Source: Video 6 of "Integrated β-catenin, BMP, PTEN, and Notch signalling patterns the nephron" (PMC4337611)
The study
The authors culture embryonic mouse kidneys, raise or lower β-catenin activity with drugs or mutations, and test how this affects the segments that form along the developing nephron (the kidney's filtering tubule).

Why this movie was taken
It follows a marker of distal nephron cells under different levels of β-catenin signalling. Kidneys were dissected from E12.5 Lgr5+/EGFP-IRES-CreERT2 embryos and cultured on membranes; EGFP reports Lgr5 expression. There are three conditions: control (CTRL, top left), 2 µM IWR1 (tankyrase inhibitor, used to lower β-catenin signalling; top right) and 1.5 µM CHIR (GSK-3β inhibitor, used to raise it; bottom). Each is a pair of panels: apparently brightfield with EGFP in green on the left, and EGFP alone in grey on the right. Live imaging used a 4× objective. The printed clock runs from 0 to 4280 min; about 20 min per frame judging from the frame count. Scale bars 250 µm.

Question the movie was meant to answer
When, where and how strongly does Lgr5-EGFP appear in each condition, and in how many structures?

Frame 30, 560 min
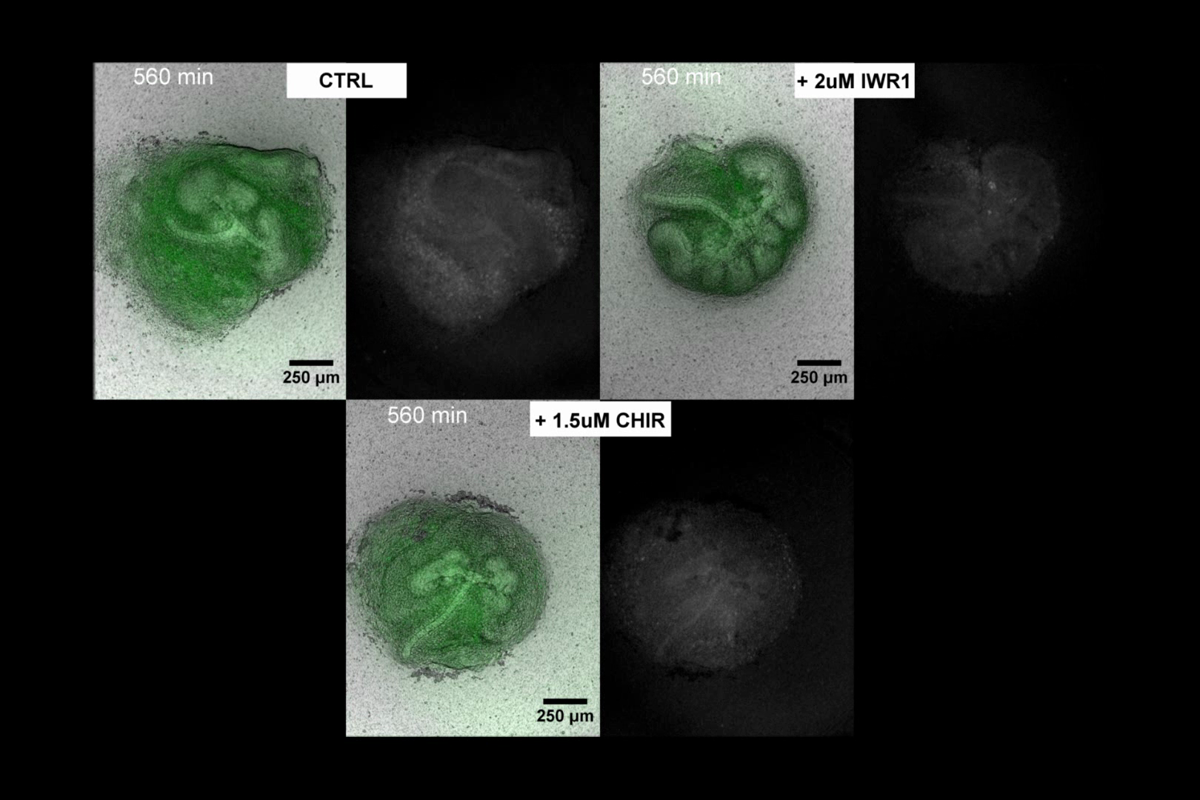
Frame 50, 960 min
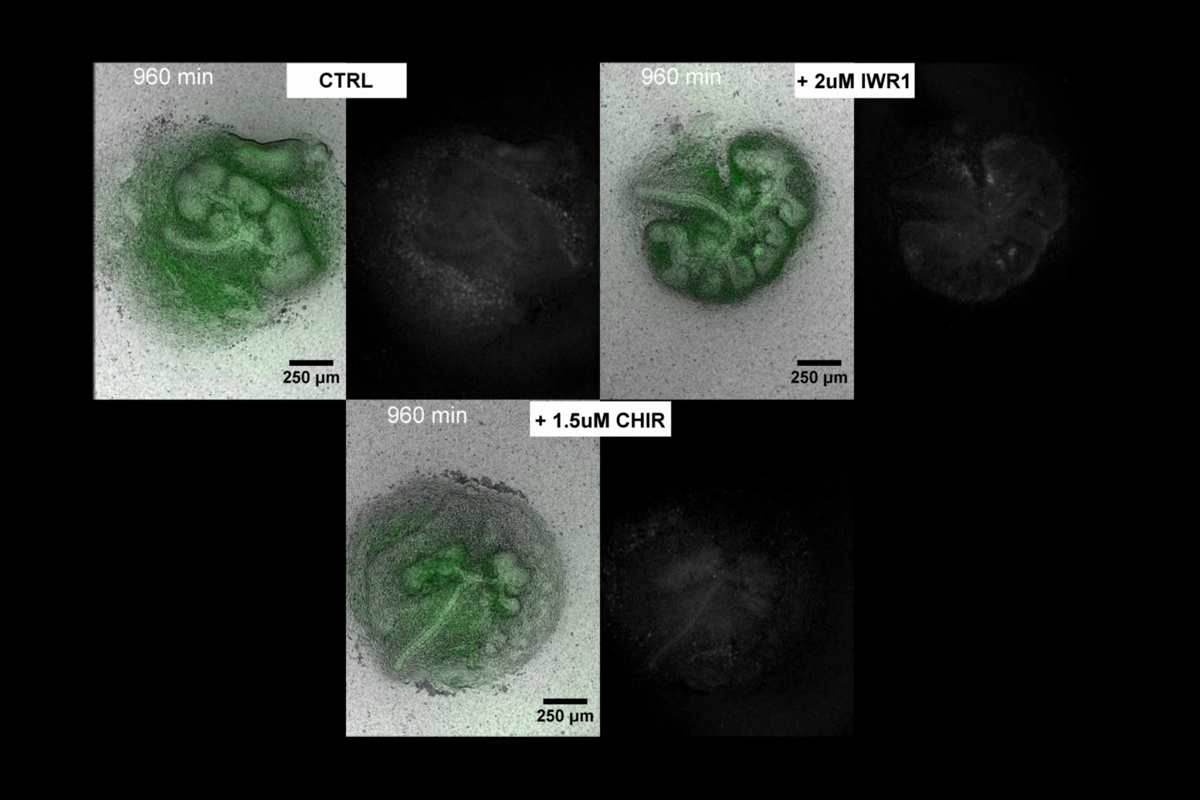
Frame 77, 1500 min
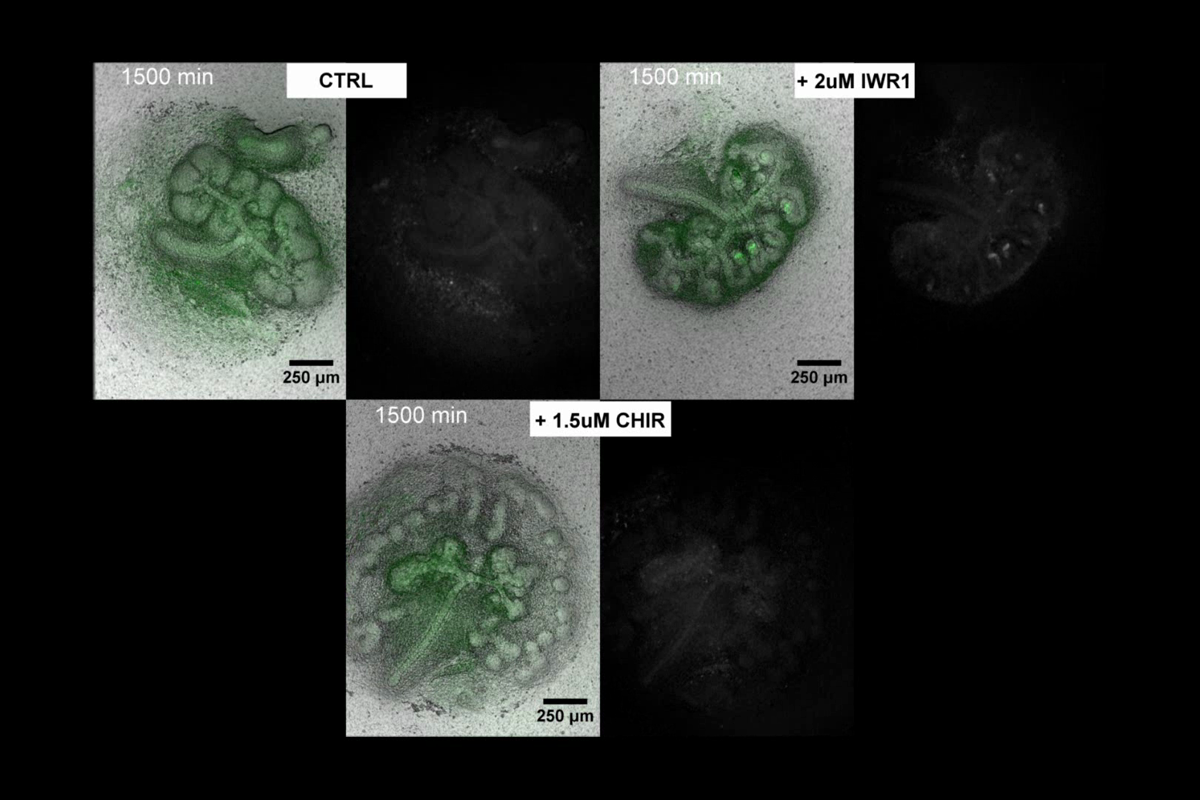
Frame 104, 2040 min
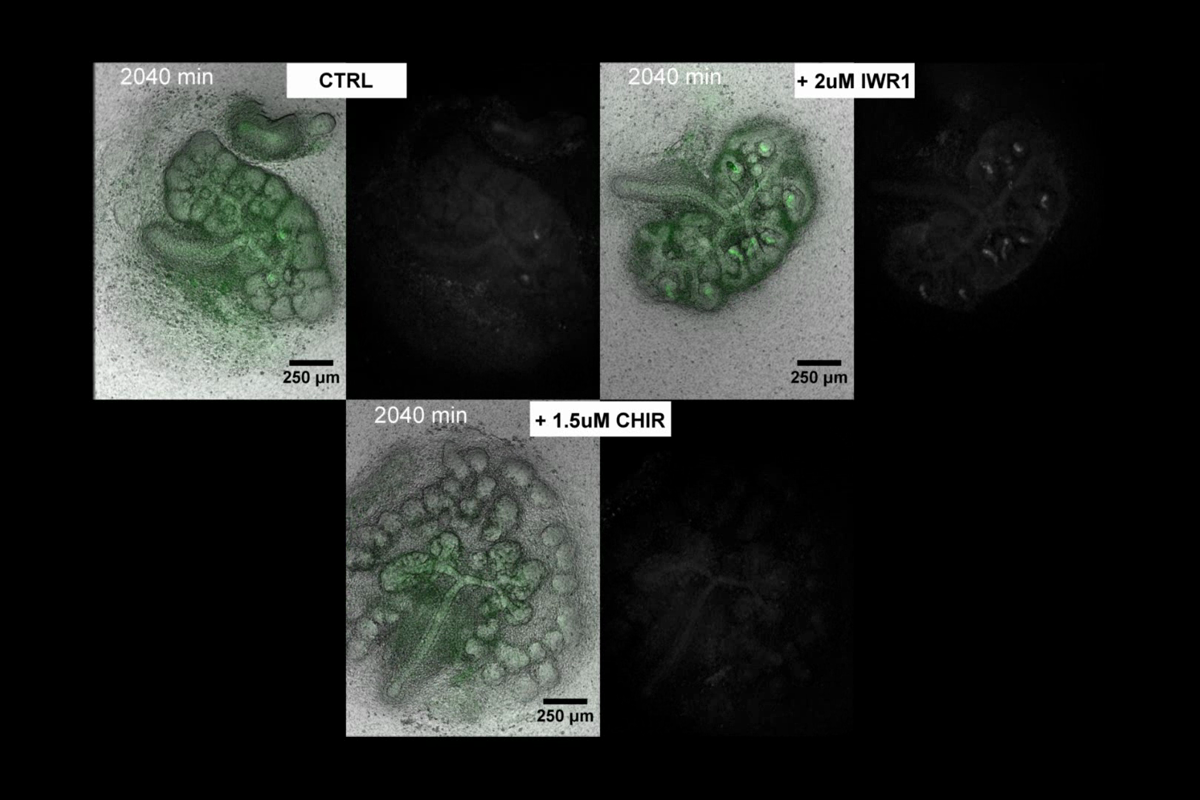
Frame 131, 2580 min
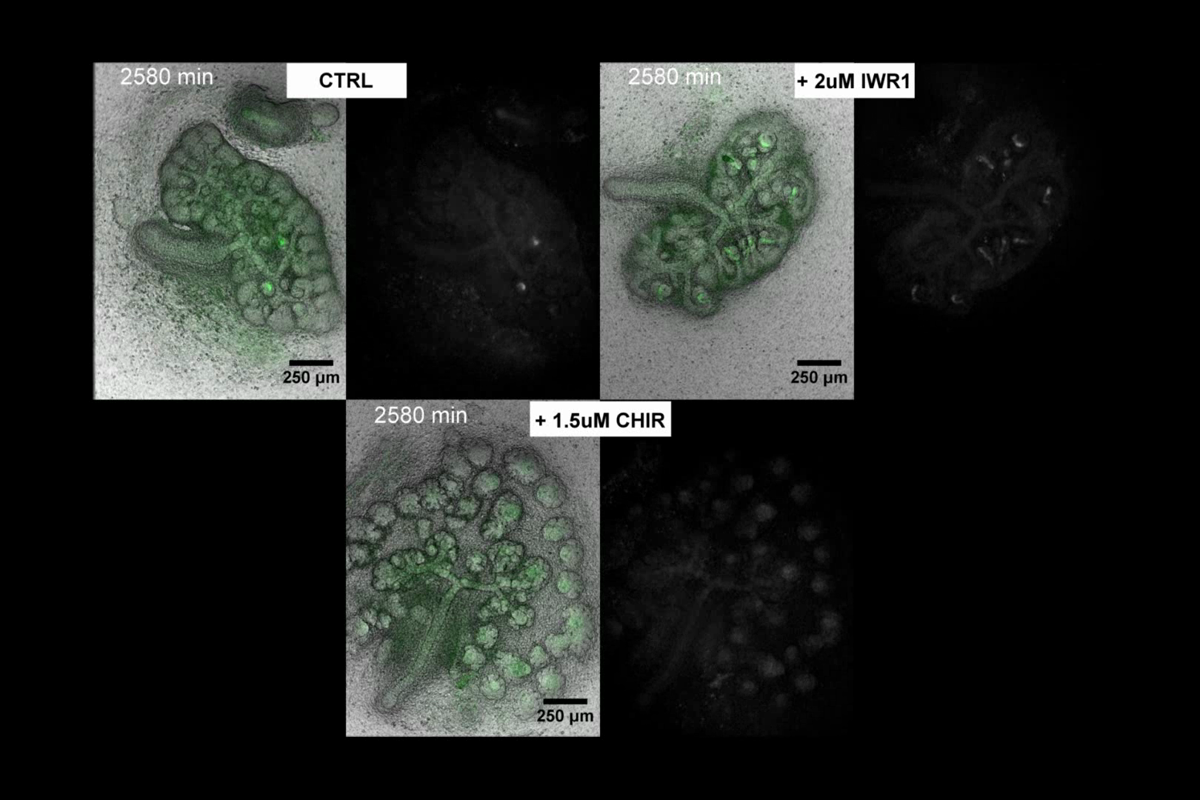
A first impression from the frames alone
Bodies that condense at different times switch on Lgr5 almost together. Seen: the first rounded bodies appear on one flank from about 880-1060 min and others join around the rim until about 1500 min, a spread of several hundred minutes. EGFP is first faint in a few bodies at about 2160 min and present in most by about 2300 min, a much narrower window. Inference: Lgr5 onset under CHIR may follow a shared trigger, such as total drug exposure, loss of the progenitor pool, or a diffusible signal, rather than a timer started when each body condenses. The notes treat the delay but not this narrowing. A common detection threshold could sharpen the apparent synchrony.

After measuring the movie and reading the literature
Late-forming nephron bodies partly catch up on Lgr5
In one mouse kidney treated with CHIR, 24 tracked nephron bodies that formed over many hours began to show the distal marker Lgr5 over a somewhat narrower but still several-hundred-minute spread, so later bodies may partly catch up, but the switch-on is not simultaneous and its cause is untested.

What cannot be settled comes first. The cause needs staggered CHIR, mixed early and late bodies, or at least a second Lgr5 kidney under CHIR. None is available: 0 of 5 opened movies pair the two. All numbers are from 24 bodies in one kidney.

Seen: pale bodies condense first on the lower right flank and later along the top, and the 24 tracked ones later show Lgr5-EGFP. I followed each in brightfield and timed condensation and EGFP onset.

The first reader's narrow window is partly right. By the most sensitive criterion 17 of 24 bodies start within 2160-2300 min, while no window of that length holds more than 11 of 24 condensations. By stricter criteria it holds 13, 10 or 2 of 24. Onsets still span 400-540 min. Onset SD (103-124 min) is below condensation SD (142-160 min) in 8 of 8 pairings, but 7 of 8 intervals include no difference. Some condensation spread is scoring error; the error-reduced value is about 130 min.

Does onset follow body age? Neither simple answer fits. Simultaneous onset would give an SD of 20-59 min, well below that observed. A fixed delay would give a correlation of 0.61-0.76 after allowing for measurement error, and 0.31-0.57 is observed; subtracting body age does not tighten onset. When bodies are split into older and younger halves, the younger condense 145-173 min later but light only 17-92 min later, though 6 of 8 intervals for that difference include zero. So later bodies may partly catch up.

Two results weaken the link to age: dropping two late bodies takes rho down to between -0.07 and 0.42, and removing position leaves it in 1 of 4 criteria. A regional gradient could set both times. Shared drug exposure, progenitor loss and a diffusible signal remain untested inferences, and a shared trigger with different sensitivity per body is not excluded.

The source paper shows this late Lgr5 appearance in Figure 3B and counts nephrons at 4000 min in 3C; Figure 3 supplement 1 shows Lgr5 domains without timing. I found no per-body timing there, nor in keyword readings of PMC6828815 and PMC7924951 or six searches. What is left as new is a suggestive partial uncoupling in a single kidney, which deserves a modest score.

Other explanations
1. Timer started at condensation, with variable delay (about 25%). For: positive link in 8 of 8 pairings; correlation with age; SD ratios mostly include 1. Against: SD of the condensation-to-onset lag is 1.09-1.54 times the onset SD in 8 of 8 pairings, so subtracting body age does not tighten onset; a fixed lag predicts r 0.61-0.76 after allowing for measurement reliability, observed 0.31-0.57, and rho 0.83-0.90 in simulation, observed 0.19-0.52.
2. One shared trigger at one moment (about 10%). For: 17 of 24 onsets fall in the first reader's window by +3 SD; weak raw correlation. Against: with real trace shape and noise, simultaneous onset gives SD 20-59 min, observed 103-124. The simulated noise understates real disagreement between two EGFP measures (r 0.50-0.79), so this is a rejection of strict simultaneity only; a shared trigger with different sensitivity in each body is not excluded.
3. Regional gradient setting both times (about 15%). For: lower bodies condense and light first (condensation vs y rho -0.56 to -0.69; onset -0.46 to -0.67, three onset criteria) and the age link mostly fades once position is removed. Against: +3 SD keeps rho 0.43; neighbours share onset time in only 1 of 3 criteria tested.
4. Detection threshold sharpening apparent synchrony. For: +5 onset goes with final brightness (rho -0.50, p = 0.014). Against: the tightest clustering is in +3 SD and 10%-of-own-level, and 10% onset is not related to brightness (rho -0.14). It may contribute but does not explain the whole cluster.

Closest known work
PMC4337611 (source, opened by passages): same experiment, many Lgr5-positive ectopic bodies under CHIR; does not compare condensation time with Lgr5 onset in the passages read. Nearest. Left as new: only the per-body timing comparison in one kidney.
PMC6828815 (opened by keyword): beta-catenin loss and gain in mouse nephron segments, cites the source; no match for Lgr5, synchron or onset. It lists Lindstrom 2018 (time-dependent fate acquisition), which I searched for and did not find, so not read.
PMC7924951 (opened by keyword): CHIR and commitment of cultured nephron progenitors; no match for Lgr5, synchron, time course or 72 hr.
PMC6363379 (abstract only): stochastic progenitor commitment, not Lgr5 onset.
Six searches in all; none returned a test of Lgr5 onset synchrony.

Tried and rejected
My first draft said the near-synchrony was not in the pixels. Recounting showed 17 of 24 onsets inside the first reader's window by the most sensitive criterion, so that was too strong and is withdrawn.
Hinge-fit onset: several fits at the lower bound (frame 90). Absolute brightfield threshold: several values at the first frame, two undefined. Both dropped; their correlations on 25 bodies were -0.00 to 0.36.
+10 grey levels: SD 130, ratio 0.82-0.91, rho 0.19-0.26; the weakest narrowing.
Error-corrected r of 0.56-0.79 assumes independent errors in paired measures that share one track; it may be too high or too low.
IWR1 foci appear in turn from about frame 31 to 73 by eye; not tracked, so no numerical control. Control kidney has too few foci.
By-eye condensation was scored by an observer who had seen the EGFP. Bodies at the cut left edge were not included.

